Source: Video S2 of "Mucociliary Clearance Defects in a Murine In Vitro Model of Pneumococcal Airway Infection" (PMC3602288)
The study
The authors grow mouse tracheal epithelial cells at an air-liquid interface until they carry beating cilia, add live Streptococcus pneumoniae to the apical side, and examine ciliary beating, surface fluid flow and cell architecture over the first hours.

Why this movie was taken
To put function and morphology of the cultures side by side. Rows, by label: control (type not stated); D39, wild-type pneumococcus (2h30 left, 3h right); plyA(-), its pneumolysin-deficient derivative (2h45 left, 3h right). Left column: greyscale live microscopy of the ciliated surface, probably the phase-contrast high-speed recordings (100 or 125 frames per second, 2 to 2.6 s, room temperature); playback speed not stated. Right column: cultures fixed directly after the live recording; red is most likely phalloidin (F-actin), shown as 3D views from confocal Z-stacks. The view goes from edge-on to face-on, so motion there is a change of viewpoint, not time. No scale bar.

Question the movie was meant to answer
How do ciliary beating and the F-actin cytoskeleton in cultures given either strain compare with the control?

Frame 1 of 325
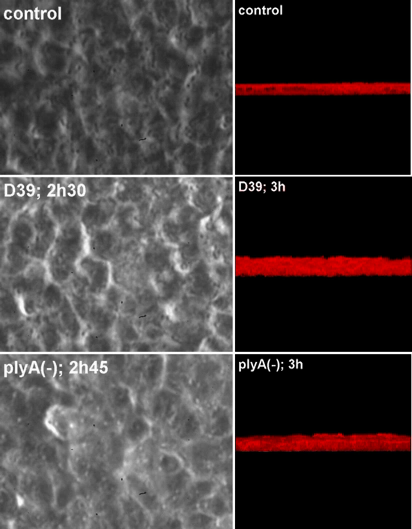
Mouse tracheal epithelium grown at an air-liquid interface forms a sealed sheet in which multiciliated cells sit among non-ciliated neighbours. Dynein motors, fuelled by ATP, bend each cilium's axoneme, and coordinated strokes push surface fluid along. Beneath the cilia, an apical actin meshwork helps hold the basal bodies, while actin belts at the junctions tie cells together. Pneumolysin, which the plyA(-) strain lacks, makes pores in cholesterol-containing membranes; in other cells it lets in calcium [PMC9363592], disturbs ATP balance [PMC5760655] and can bind actin directly [PMC3659287]. Comparing the strains therefore asks whether this toxin accounts for any change in beating or actin order, or whether other bacterial products or host responses contribute.

At this point all three cultures still hold a packed cell layer. Cell outlines stand out more sharply with D39 than in the control, perhaps because cells have rounded or swollen, or because cilia blur the control surface, though focus could do the same. A single frame cannot show whether cilia beat. Edge-on, F-actin spans each fixed sheet without a gap. The band is about 1.6 times as thick as the control's with D39 and 1.4 times with plyA(-), and one edge is uneven in both, most so with plyA(-). That could mean the infected layers have buckled or bulged, but stack depth may differ, so swelling cannot be inferred. Junctional actin is hidden from this angle.

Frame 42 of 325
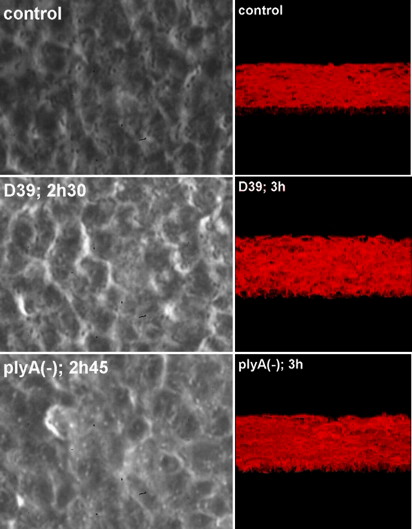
Cilia beat in all three cultures, but the beating covers much less of either infected surface. In the control, fine texture over most cells brightens and darkens rhythmically while the outlines beneath stay put, as expected when axonemes bend repeatedly; rhythmic motion covers roughly four fifths of the field. With D39 it is confined to patches of one or a few cells, about a third of the field, and with plyA(-) to a few patches, nearer a fifth. One beat takes about five or six recorded frames in the control, four or five with D39 and seven or eight with plyA(-). Neighbouring patches differ in rhythm, so shaking of the whole dish cannot explain them.

The surviving patches show that at least these infected cells keep ATP and working dynein. Quiet areas could hold arrested cilia, non-ciliated cells or cilia out of focus, and no earlier view of the same fields tells these apart. Beating patches without pneumolysin as well as with it mean that neither strain has stopped every cilium.

The fixed sheets only tilt, so their widening is not swelling. F-actin remains continuous in all three, with cell outlines still foreshortened, and the upper edge undulates in both infected sheets.

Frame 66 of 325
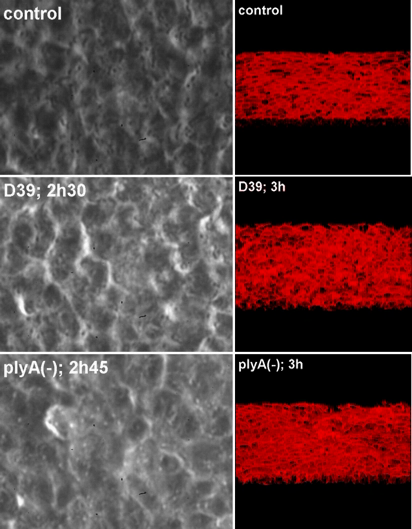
Ciliated cells keep up their rhythm in all three cultures while the cells themselves hold position. The control surface moves almost everywhere except over a few dark, smooth cells that are probably non-ciliated. With D39 and plyA(-), the same beating patches continue and their neighbours stay quiet, so the changing shade inside those infected cells is real ciliary motion rather than recording noise. Within a patch, the intensity swing is about as large in raw brightness as in the control, but the infected views are brighter, and brightness does not measure stroke length or how well a stroke moves fluid.

The infected cells remain packed together without retracting or detaching during this clip. Dynein is therefore still powered in part of each sheet. Any failure to move fluid here could come from too few beating cells, poor coordination or weak strokes, none of which can be separated without a flow tracer.

As the fixed sheets tilt, small dark spaces, probably cell interiors, begin to open between F-actin borders, most clearly in control and D39. F-actin still spans all three sheets, with no large breach, and the notch along the plyA(-) edge could be a local dip. The view remains too oblique to judge junctional belts.

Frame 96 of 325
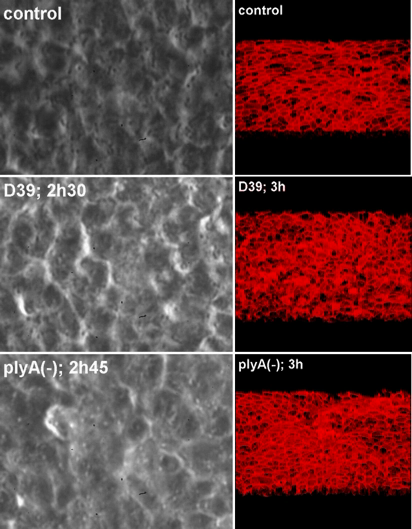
Cortical actin belts begin to resolve as the fixed sheets turn toward the viewer. In the control and plyA(-) cultures, F-actin now traces many small closed outlines, each probably one cell's junctional belt, packed edge to edge with its neighbours. Such a continuous network is what lets an epithelium bear tension and stay sealed, though actin staining cannot test the seal itself. In D39, outlines are also visible, but dense F-actin patches interrupt them. Pneumolysin-driven actin rearrangement could produce that, as could an undulating sheet whose actin layers still overlap at this angle. In plyA(-), a dense band lies beside the notch, and the sheet continues around it, favouring a surface dip over a tear.

In the live views, control cilia still beat across most of the field, while D39 and plyA(-) cilia beat in their separate patches. Cells with active cilia are thus present in both infected cultures about half an hour or less before the time on the fixed actin labels. Widespread disorder and working cilia may therefore coexist, but live and fixed fields cannot be matched cell to cell.

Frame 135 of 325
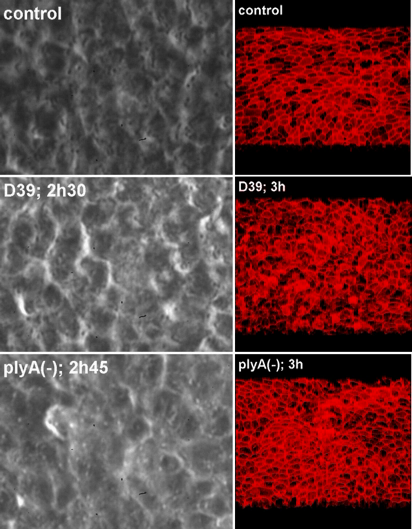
Wild-type pneumococcus now appears to leave the F-actin of some cells differently arranged from the control. As the D39 sheet opens toward the viewer, roughly cell-sized areas stay filled with F-actin among neighbours that show only outlined borders. Because these patches persist as overlap between actin layers falls, overlap becomes a weaker explanation, though it is not excluded. They could be cells gathering actin across their cortex, or cells rounding or being squeezed out of the layer. Pneumolysin could drive either: in astrocytes its pores are needed for actin-dependent retraction, yet calcium entry is not [PMC3210454]. Neither process is visible in a fixed sheet.

Control cells form a clearer mosaic of closed outlines of varied size. The plyA(-) cells keep a similar mosaic over much of the sheet, but dense actin lies along the curved surface beside the dip, from stacked layers, real accumulation or both. Without pneumolysin, then, the actin pattern is not simply the control's; the clearest contrast between strains is that D39 patches are scattered and plyA(-) actin is gathered in one region.

Live cilia keep beating in all three cultures, widely in the control and in patches with either strain, so disturbed actin arrangement does not go with complete ciliary arrest.

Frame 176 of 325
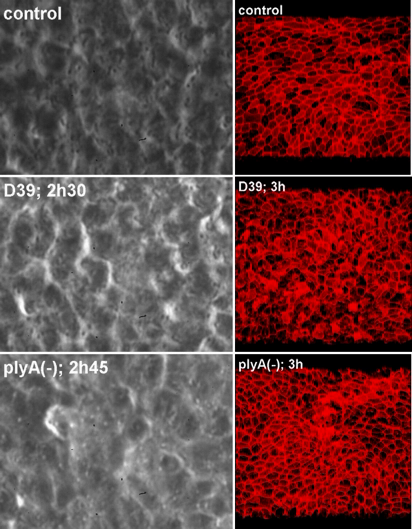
Some D39-treated cells appear to carry dense F-actin across much of their area, not only at their borders. As the sheet opens further, these patches stay solid and scattered among outlined neighbours, some beside irregular dark spaces. Part of the dense area seen at the steeper angle has cleared in every culture, which layer overlap explains, but filled patches still cover about 4 to 5% of the D39 sheet against under 1% of the control. Local folds or rounded cells could look similar, and a fixed sheet cannot show whether contraction or extrusion came first.

The plyA(-) culture has about as much filled actin as D39, so pneumolysin is not needed for dense actin to appear. Its distribution differs: it remains concentrated along one curved region beside the dip, while most surrounding cells keep closed borders. Control cells show the most even network, with broad and narrow outlines fitted together, as expected in a mixed epithelium.

The live patches of beating continue with both strains, at the same rhythm as before, and the control stays active almost throughout. The patches neither spread nor fade noticeably, so the clip samples a steady state of ciliary activity.

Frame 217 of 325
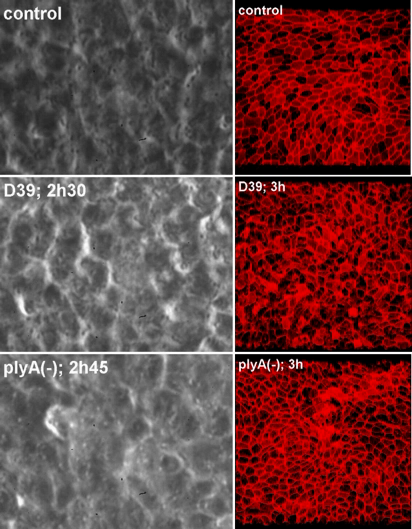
Cells exposed to D39 keep a disordered F-actin pattern now that the sheet is almost face-on. Dense, roughly cell-sized patches stay scattered among outlined neighbours, and around some of them the borders are hard to follow as closed rings. Their total area has hardly changed since the last view, so with less layer overlap left to blame, cortical contraction or rounding of individual cells becomes more likely. Pneumolysin could contribute, though local folds remain possible.

In the control, belts close around nearly every cell, and some outlines enclose faint F-actin while others look empty. That may reflect different amounts of apical meshwork in ciliated and non-ciliated cells, but no ciliary marker confirms it. The plyA(-) cells keep mostly closed belts away from the dense strip along the dip. That strip also remains solid, so it could be a fold, or cells that have themselves gathered actin.

Live cilia still beat in all three cultures, over most of the control but only in patches with either strain. Actin disorder is most scattered with the toxin-producing strain, whereas a smaller beating area is shared by both infected fields.

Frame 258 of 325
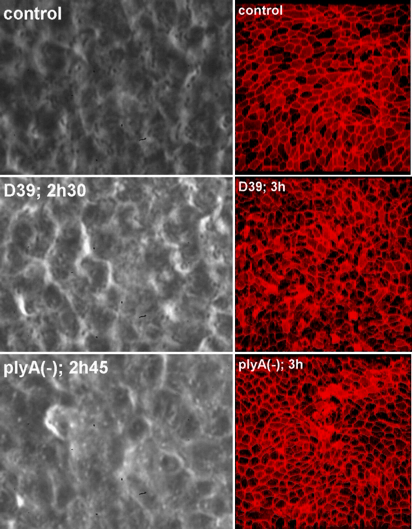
D39-treated cells show patchy actin disorder rather than collapse of the whole sheet. Nearly face-on, many cells toward its margins keep closed junctional belts, while compact, filled patches persist among them and neighbouring borders remain irregular. Some central dense actin now separates into outlines, so overlap contributed there; the patches that stay solid still fit local contraction or rounding, possibly aided by pneumolysin.

In plyA(-), streaks and cell borders show within part of the dense region, as on a sloping surface, but most of it stays solid. A fold and a local build-up of actin both remain possible, and the two could occur together if cells contract where the sheet buckles. A few smaller dense clumps lie elsewhere in the same sheet. Control belts stay continuous, apart from one wide dark space crossed by faint actin, perhaps a large cell or small dip.

Cilia go on beating across the control and within the infected patches. These live views precede the 3 h labels on the infected sheets, so some actin disorder could have arisen after the beating was recorded; the clips cannot show whether the cells with filled actin were beating ones.

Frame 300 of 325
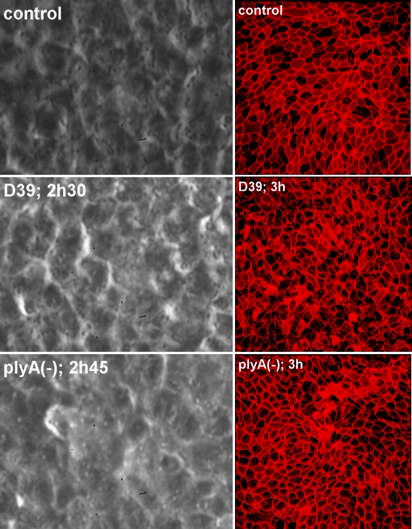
Both infected cultures combine persistent but patchy ciliary beating with altered F-actin, and the two strains differ mainly in how the actin change is spread. Control cilia keep beating over most of the field, so room temperature alone cannot explain the quiet areas with D39 and plyA(-). Fewer ciliated cells in those fields, focus, or arrest of some cells could; a bacterial product or host response independent of pneumolysin is a guess that nothing here identifies.

The fixed sheets are now essentially face-on and hardly change. D39-treated cells keep their scattered, actin-filled patches among distorted outlines, so viewing angle alone is unlikely to create them; local contraction, rounding or extrusion, possibly aided by pneumolysin, still fits. Most plyA(-) cells retain closed belts like the control's, yet their dense region stays largely solid and fills about as much of the sheet as the D39 patches do. Local actin accumulation or a fold could explain it. Pneumolysin may therefore scatter the disorder, but its absence does not leave the actin fully control-like.

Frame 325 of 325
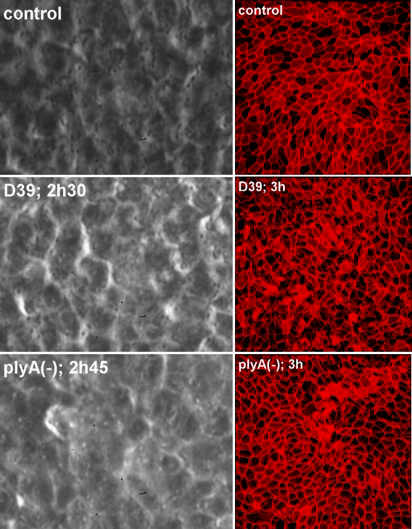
Ciliated cells are still beating in all three cultures as the clip ends, so their axonemes still have ATP to bend. In the control this covers most of the surface; with either strain it continues in the same patches as at the start, while the areas between stay quiet and the cells stay packed together. The rhythm within each culture is about the same early and late in the clip, which shows steady beating over seconds but says nothing about change over hours.

The fixed sheets do not visibly change. D39-treated cells keep filled F-actin patches among distorted outlines, whereas most plyA(-) cells keep closed junctional belts apart from their dense strip and a few smaller clumps. Together, this suggests that early infection with either strain leaves ciliary motors working in at least part of the sheet while disturbing the actin framework in places. Failed clearance, if it occurs, would then not require arrest of all cilia: cilia could beat at a normal pace from a weakened base and push fluid poorly. Stroke shape, bead flow and replicate fields, with the same field followed from before infection, would test that.

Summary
In this mouse airway sheet, dynein uses ATP to bend cilia, while F-actin belts join cells and an apical meshwork helps hold basal bodies. Cilia beat throughout the movie in all three cultures. Rhythmic motion covers roughly four fifths of the control field, a third with D39 at 2h30 and a fifth with plyA(-) at 2h45, in patches of one or a few cells. The infected cells stay packed together. These are seconds-long clips, so no onset or loss of beating was seen.

The fixed cultures' movement is only a turning view. From about frame 176, control F-actin formed a continuous mosaic of belts. The D39 culture had scattered, actin-filled patches among distorted outlines. Most plyA(-) cells kept closed belts, but a dense strip and a few clumps filled about as much of that sheet (4 to 5%, against about 1% or less of the control). Either strain therefore leaves some ciliary motors running beside locally disturbed actin; pneumolysin may scatter the disorder but is not needed for dense actin to appear.

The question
The movie answers it partly. Beating persists with both strains but covers less of the field than in the control (frames 1 to 325). A beat takes about 5.5 recorded frames in the control, 4.3 with D39 and 7.6 with plyA(-). If every recorded frame is shown at 100 per second, that is roughly 18, 23 and 13 Hz; recordings at 100 or 125 per second could account for much of the difference, so no slowing by infection is established. F-actin is clearly disordered with D39 and locally abnormal with plyA(-); frames 176, 258 and 325 show this best. Frame 1 shows neither beating nor junctional actin.

The limits are one field per condition, no pre-infection view, quiet areas that may be non-ciliated or out of focus, and live and fixed fields that may not match. In the paper's other movie, the extent of beating varies between uninfected fields too, and D39 cultures still beat at 4 h. The movies cannot identify an agent or show stroke efficiency.

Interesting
First, beating infected cells lie beside quiet ones, and neighbouring patches differ in rhythm (frames 1 to 325). Patchy beating could move little fluid even if each cilium keeps a normal pace. Confidence is high that patches beat, low that infection caused the gaps. Following one field from before infection with a cilia label and bead tracking would test it.

Second, cell interiors hold less F-actin relative to their borders in plyA(-) (about 0.56) than in the control (about 0.64), with D39 between (frame 325). Apical meshwork might thin even where junctional belts survive. In ependymal cells, losing apical actin lets beating cilia detach with their basal bodies [PMC5996024], so a weaker base here could make strokes inefficient. Confidence is low, because projection, staining or cell composition could explain it. Basal-body labelling with apical F-actin measured at equal exposure, and stroke shape in high-speed side views, would test it.

Third, the plyA(-) dense strip persists face-on. It could be a fold, or cells contracting around a local injury without pneumolysin. Confidence is high that it is present, low about why. Cross-sections through the strip, phospho-myosin and death markers, and replicate uninfected cultures would distinguish these.

